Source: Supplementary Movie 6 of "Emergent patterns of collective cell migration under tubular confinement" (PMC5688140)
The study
The authors let sheets of epithelial cells migrate into fibronectin-coated cylindrical PDMS microtubes, 25 to 250 µm in diameter, and test how tube size (confinement and curvature) affects the organisation and collective movement of the cells.

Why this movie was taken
It belongs to a set mapping velocity fields in tubes of different diameter; this one is the 250 µm tube, the widest used. The cells are untreated MDCK (dog kidney epithelial) cells stably expressing Histone1-GFP, so nuclei appear white. Confocal z-stacks covering the whole tube were computationally cut open and flattened into one panel: the horizontal axis is the tube circumference (the left and right edges adjoin on the real tube) and the vertical axis is the tube length. Overlaid arrows are local velocities from particle image velocimetry; arrow colour gives speed, from blue (0) to dark red (0.6 µm/min). Frames are 10 min apart; the printed clock (h:min) runs from 00:00 to 22:30. Scale bar 60 µm.

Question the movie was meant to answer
In which directions and how fast do cells move in different parts of the sheet in a 250 µm tube, and how does this change over time?

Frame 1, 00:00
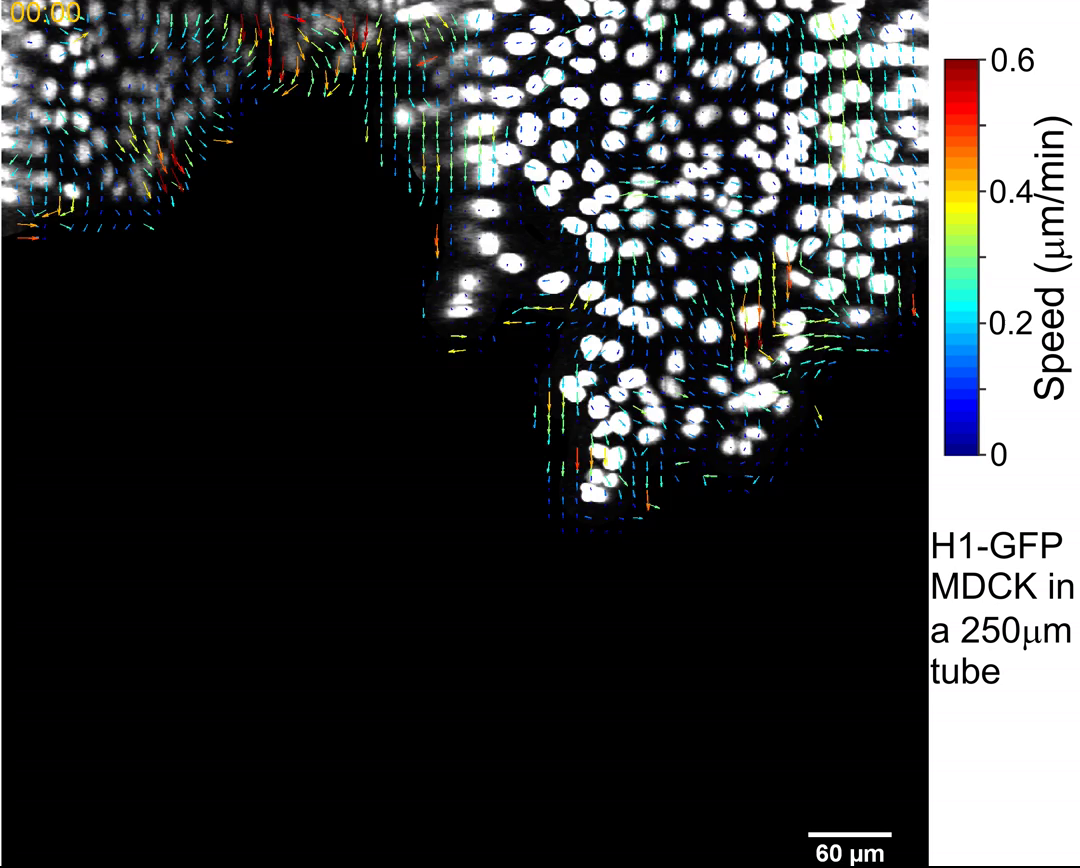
The system is a sheet of MDCK kidney epithelial cells spreading along the inner wall of a fibronectin-coated tube, with Histone1-GFP marking each nucleus. The cells pull on fibronectin through integrins and actomyosin, and cadherin junctions pass forces to their neighbours. In flat MDCK sheets, free space lets edge cells extend lamellipodia, and followers polarise and crawl as well, so the group advances together. The experiment asks how well that coordination holds on a wide, gently curved wall, where the sheet closes on itself around the circumference.

The sheet has already entered, but its front is very uneven: one sector of the circumference leads as a broad lobe, roughly 300 µm ahead of a deep bay. This could reflect uneven entry or finger-like leadership; one frame cannot tell. Motion is patchy. Many edge and follower cells move down the tube, some at 0.4 µm/min or more, while cells on the lobe's flanks move sideways onto bare wall. Much of the interior is slow and less aligned, and even the lobe's tip mixes fast and nearly still patches. Nuclei around the bay are dim and blurred, probably from imaging depth, so the high speeds there are less certain.

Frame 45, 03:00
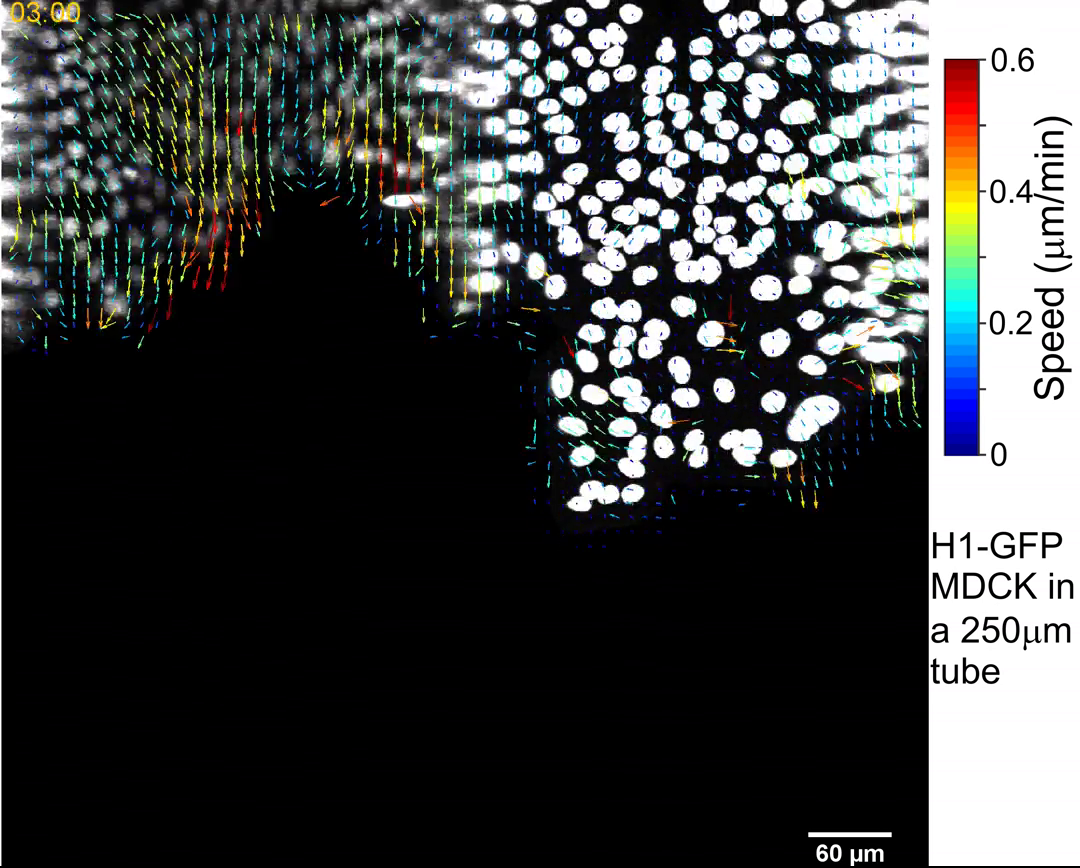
The sheet is evening out its front: the lagging sectors now migrate fastest while the leading lobe has nearly stalled. Cells at the head of the bay advance roughly 70 µm in 3 h, about 0.4 µm/min, and those on its far flank move about as far. This edge displacement supports the high speeds I doubted earlier. Their followers now share a coherent drift down the tube, suggesting that cells well behind the edge have polarised together.

The lobe's tip gains almost no ground. Its cells change neighbours, and its clustered nuclei spread into a row, while most interior cells stay slow and poorly aligned. This weakens the idea of a finger actively led from its tip, at least for now. Tip cells may be held back by junctional tension or lack persistent polarity. Smaller, denser nuclei in the lagging sectors suggest that crowding favours spreading there. Actin cables can help close concave edges in other epithelia, but the mainly axial flow here fits crawling better.

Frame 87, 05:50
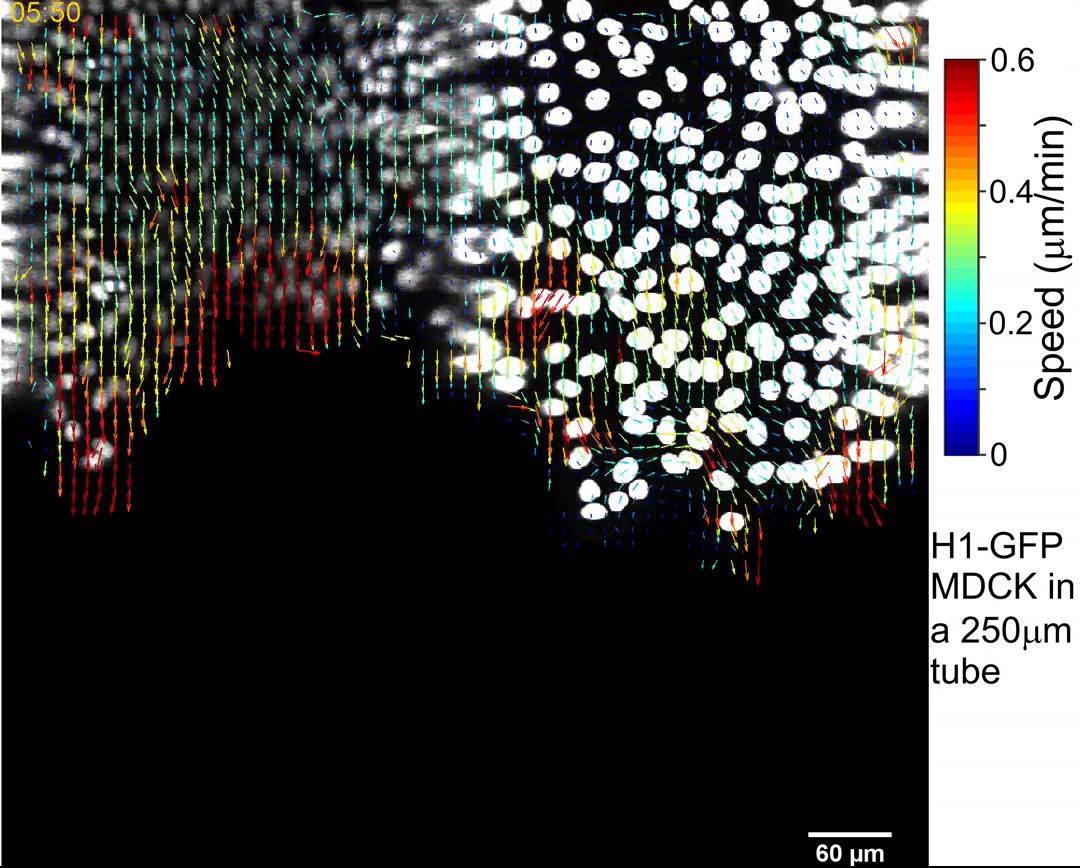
The sheet has speeded up, and coordinated flow down the tube now reaches into the formerly slow lobe. Cells at the head of the bay advance about 100 µm in 170 min, roughly 0.6 µm/min, faster than before. On the bay's far flank, a small group pushes ahead at a similar speed as a new local protrusion. The front's unevenness falls from about 250 to 170 µm.

In the lobe, followers first move sideways and obliquely, then turn down the tube by 05:50. They close the sparse gap behind the stalled tip, where nuclei stay nearly in place until one cell breaks forward late. Followers are therefore not simply towed by tip cells. They probably align with moving neighbours through cadherin-transmitted stress and their own hidden (cryptic) lamellipodia, though pushing from behind could contribute. Deeper lobe cells remain slower, at about 0.25 µm/min, and their nuclei become more widely spaced, consistent with the sheet stretching between fast and slow zones.

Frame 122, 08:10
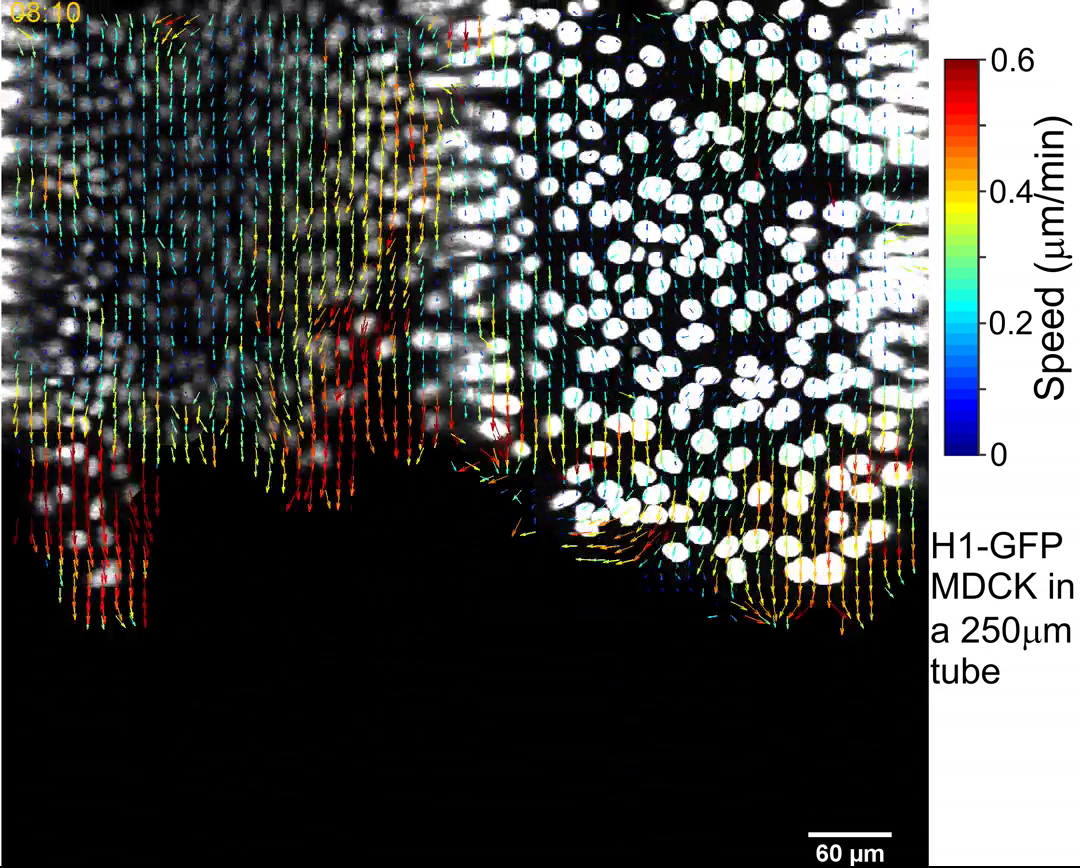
The sheet still flows down the tube, but the fastest migration is now concentrating near the edge. Bay cells first advance as a broad, coordinated front and gain about 80 µm in 140 min. By 08:10, part of the bay's edge slows while a neighbouring stream stays near 0.6 µm/min. The group on the bay's far flank holds that pace and draws level with the lobe; across the seam, the two are neighbours.

In the lobe, the cell that broke forward stalls by about 07:00. A crowded row on the seam-side flank then comes up level with it, covering roughly 70 µm overall. Leadership here therefore passes between edge cells, perhaps as lamellipodial polarity is lost and regained. Followers on the bay side surge obliquely before axial flow resumes, suggesting that alignment is repeatedly renegotiated through junctional pulling and crowding. Deeper cells slow again by 08:10, so edge traction probably moves them only intermittently. A cluster of small nuclei in the lobe could reflect recent divisions, but I cannot trace its origin.

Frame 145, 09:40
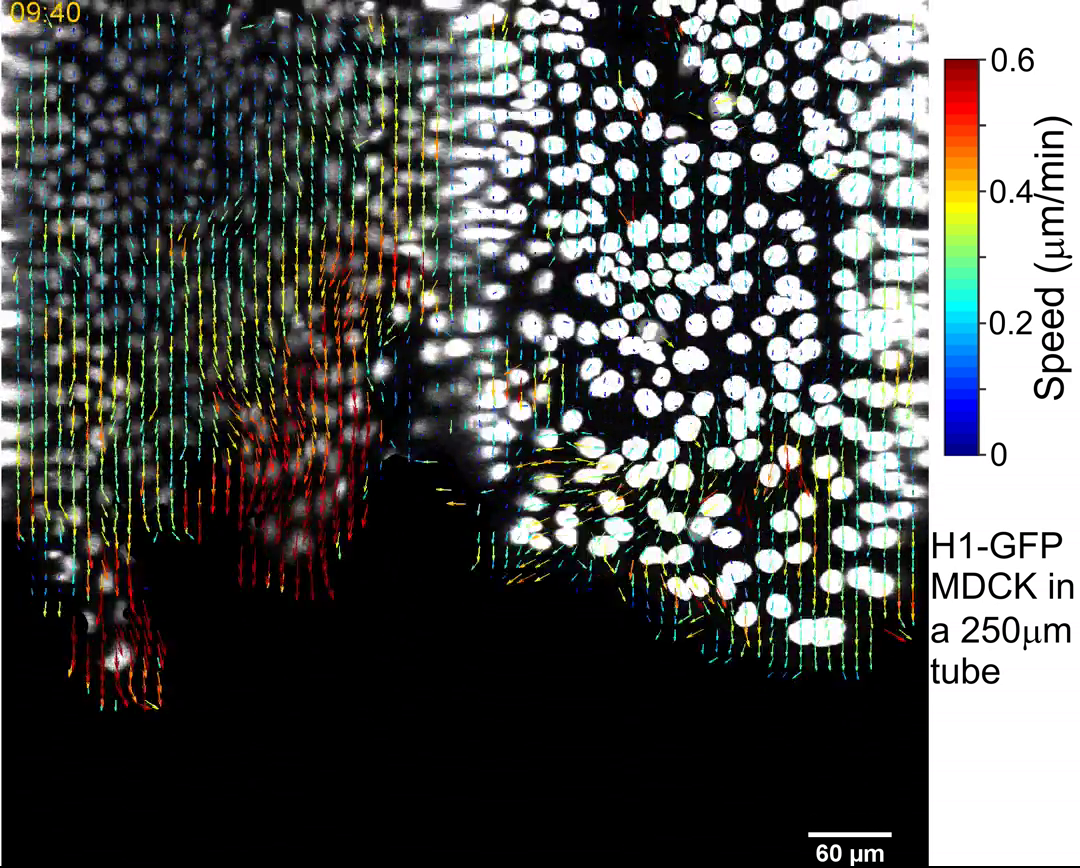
The front is roughening again: migration has concentrated into two fast streams, and the gap between its most advanced and most lagging edges grows from about 130 to 170 µm. The group on the bay's far flank keeps about 0.65 µm/min, takes the overall lead from the lobe, and narrows to a few cells behind one bright nucleus, while cells beside it toward the seam barely advance. This now resembles the leader-tipped fingers of flat MDCK sheets, although lamellipodia are invisible with a nuclear marker.

The bay stream also gains about 60 µm, with fast followers reaching more than 200 µm behind its edge. Next to it, toward the lobe, the edge stalls and a nucleus-poor cleft deepens, probably because junctions carry less of the pull across this shear zone; cells could also be thinning there.

Lobe-tip cells advance about 45 µm in a burst, then slow by 09:40. Bay-facing flank cells instead crawl sideways and obliquely toward open wall, so lobe flow splits. Deeper cells remain slow, indicating that edge motion still propagates only short distances there.

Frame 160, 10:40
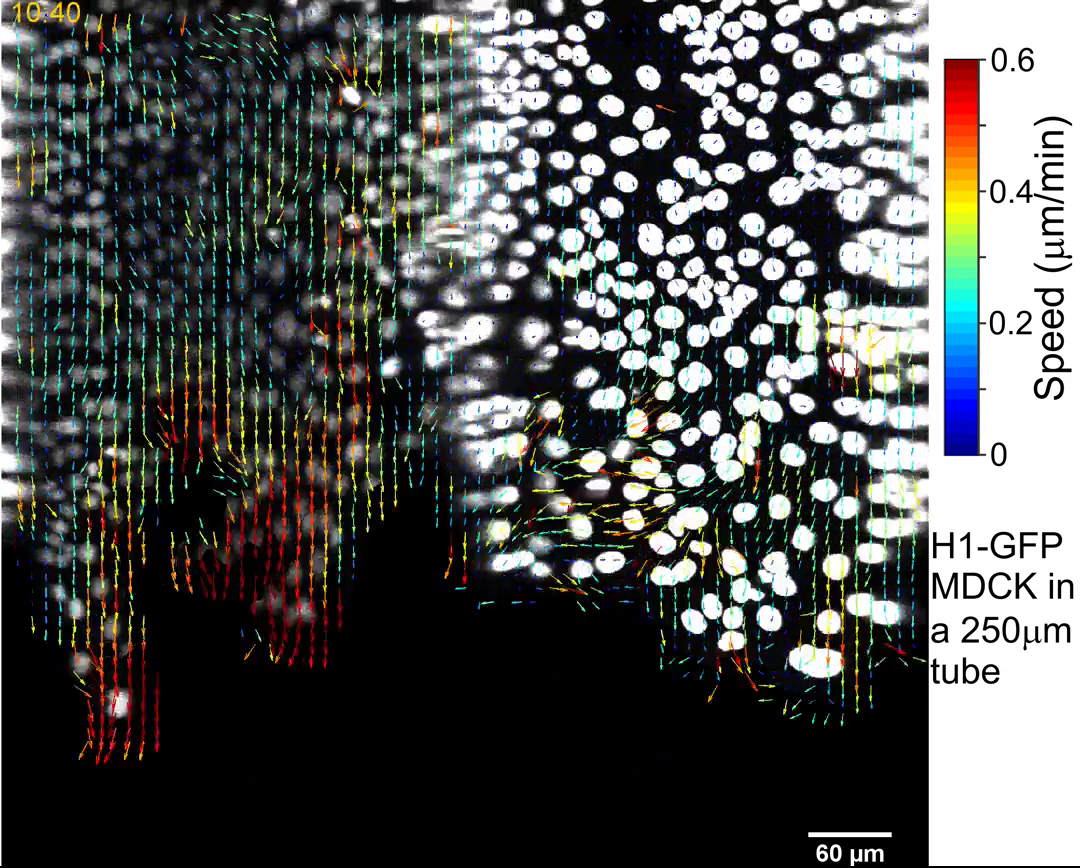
The two fast streams persist, and the bay stream now outruns the finger: its nuclei advance about 50 µm in an hour, roughly 0.8 µm/min and above the arrow scale, against about 36 µm for the finger's tip nucleus. Both keep their heading down the tube, so edge polarity has become more durable than in the earlier stop-and-go phases. Between them the sheet lags, and a nucleus-poor notch opens where the edge had been continuous. Cells there are probably stretching or parting as the streams pull ahead.

The lobe follows at about 0.35 µm/min. A fast patch first lies among its followers, then appears nearer the edge before fading by 10:30. This fits motion relayed cell to cell, though one quick cell could do the same. On the bay-facing flank, the rows behind the edge keep moving around the circumference toward the bay at about 0.3–0.4 µm/min throughout, and their nuclei spread apart. The edge itself briefly surges down the tube and is disordered by 10:40, so sideways spreading is steady among followers but not at the margin. Deeper lobe cells remain slow.

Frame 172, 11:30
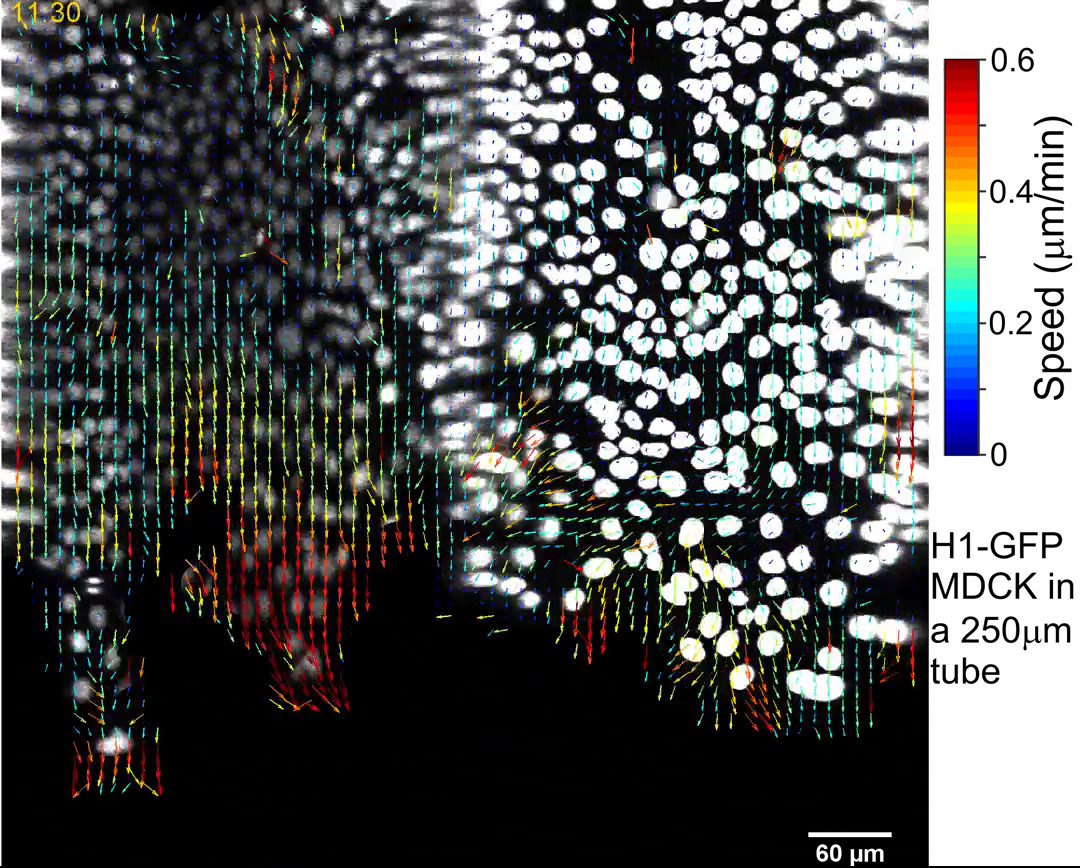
The two streams now differ in how far motion is shared. In the finger, the tip nucleus still advances about 28 µm in 50 min (0.55 µm/min), but its followers slow from about 11:10 and the gap behind it widens. The tip is probably crawling by its own traction and stretching a thin chain, rather than being pushed. One follower divides meanwhile: its nucleus flattens into a plate at 11:20 and separates into two along the tube at 11:30. The bay stream's tip keeps about 0.75 µm/min, and its fast zone spans many cell rows, so its cells remain mechanically coupled.

The lobe still moves by turns. Cells on its bay-facing flank drift around the circumference, then surge obliquely onto open wall at 11:10–11:20. That burst fades there by 11:30, while cells nearer the tip quicken. Edge cells beside the tip pair gain about 27 µm and draw nearly level with it. Deeper cells drift at only about 0.2 µm/min or less, and a nucleus-poor band opens behind the flank's front rows. Cells there are probably being stretched between fast and slow rows.

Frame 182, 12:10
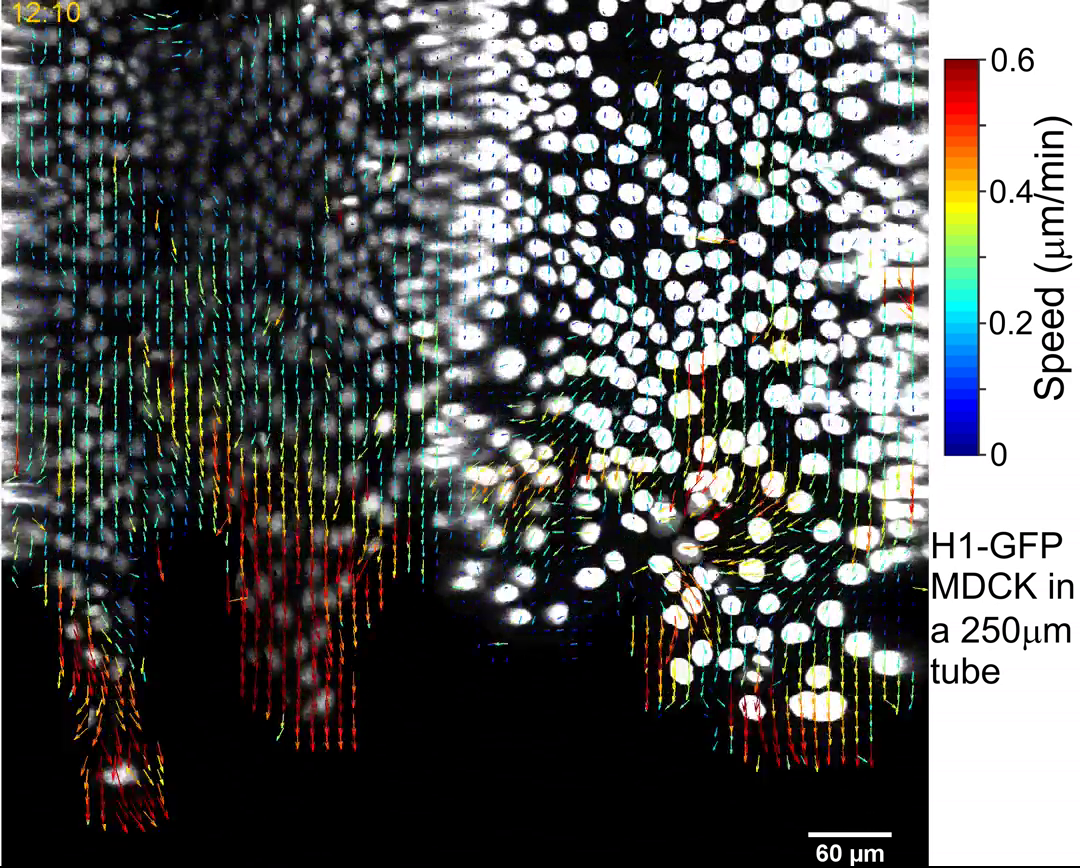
The lobe's followers are now catching up, so the edge's pull reaches them after a delay. From 11:50 to 12:00, a compact group behind the nucleus-poor band surges down the tube and obliquely toward the bay, while seam-side neighbours turn sideways into the same space. Junctional tension probably orients them toward the sparse region. Several lobe cells round up and divide at this time: near the convergence, hazy compact nuclei at 11:50–12:10 are probably mitotic, and beside the lobe's tip one forms a plate by 12:00 and separates into two along the tube by 12:10. Cells deeper still stay slow.

The lobe's edge is splitting. Tip-side cells advance about 15–25 µm, whereas bay-facing flank cells spread sideways and nearly stop by 12:10, leaving a notch between them.

The bay stream's tip keeps about 0.75 µm/min, with fast motion across many rows, so its coordination persists, and it draws level with the lobe's tip. The finger's tip holds about 0.55 µm/min, and its followers speed up from 12:00. A wide nuclear gap remains, but the chain has evidently not lost its ability to follow.

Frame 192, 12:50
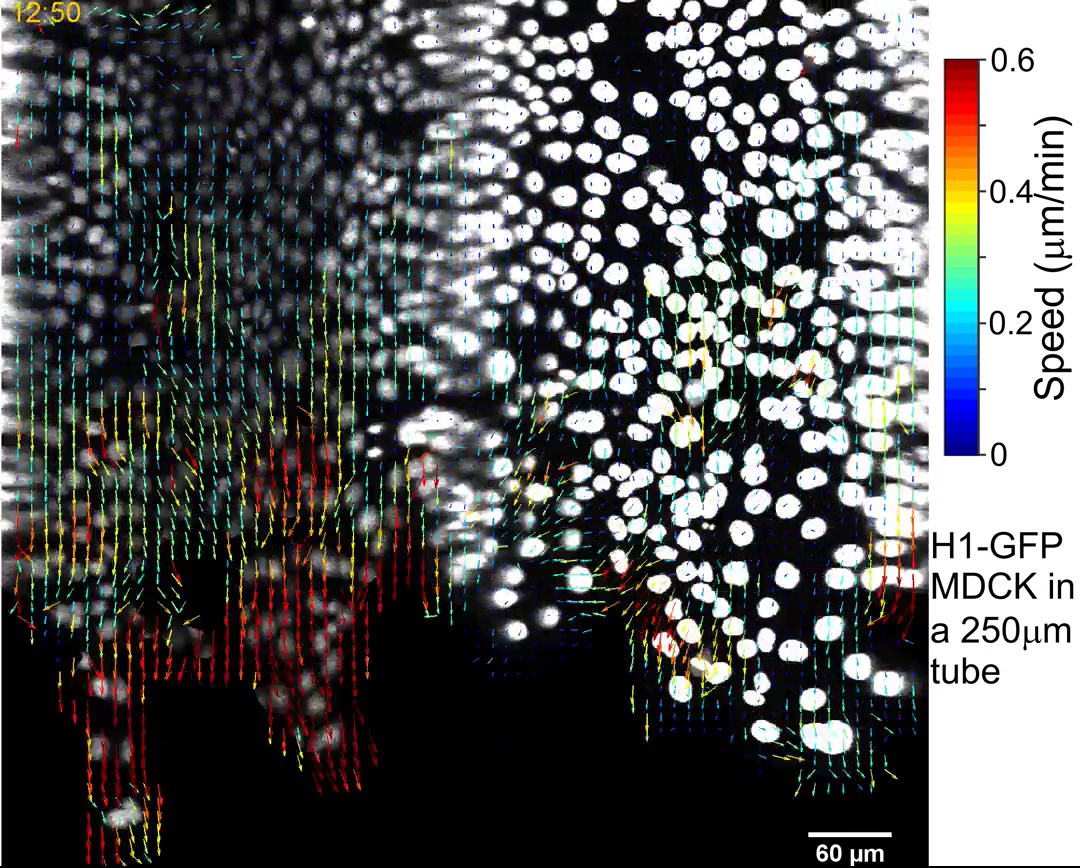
The finger's chain is tightening and the cleft beside it is being bridged, so the two streams are rejoining. The tip nucleus advances about 30 µm (0.75 µm/min), but followers run faster and the nuclear gap behind it shrinks by roughly a third. They were slow to respond rather than detached. From 12:20, finger-side cells veer into the cleft toward dim nuclei lying between the streams. By 12:50 a thin strand joins the streams and moves down the tube, leaving a nucleus-free pocket behind it. Which stream the strand's cells came from is unclear, because dim cells had already reached into the cleft from the stream's flank. The pocket could be bare wall or very thin cells. The bay stream eases to about 0.6 µm/min but stays aligned over many rows.

In the lobe, the follower surge peaks around 12:20 and packs nuclei into the formerly sparse band. Motion then shows up in two places: bay-facing flank cells surge obliquely from 12:30 to 12:40, while moderate axial flow shifts some 50 µm or more deeper as the band calms. That deeper flow fits a backward-travelling stretch wave, as in flat MDCK sheets (PMC5990758), with each row probably pulled into motion by the one ahead. The tip pair gains about 20 µm, slowing late.

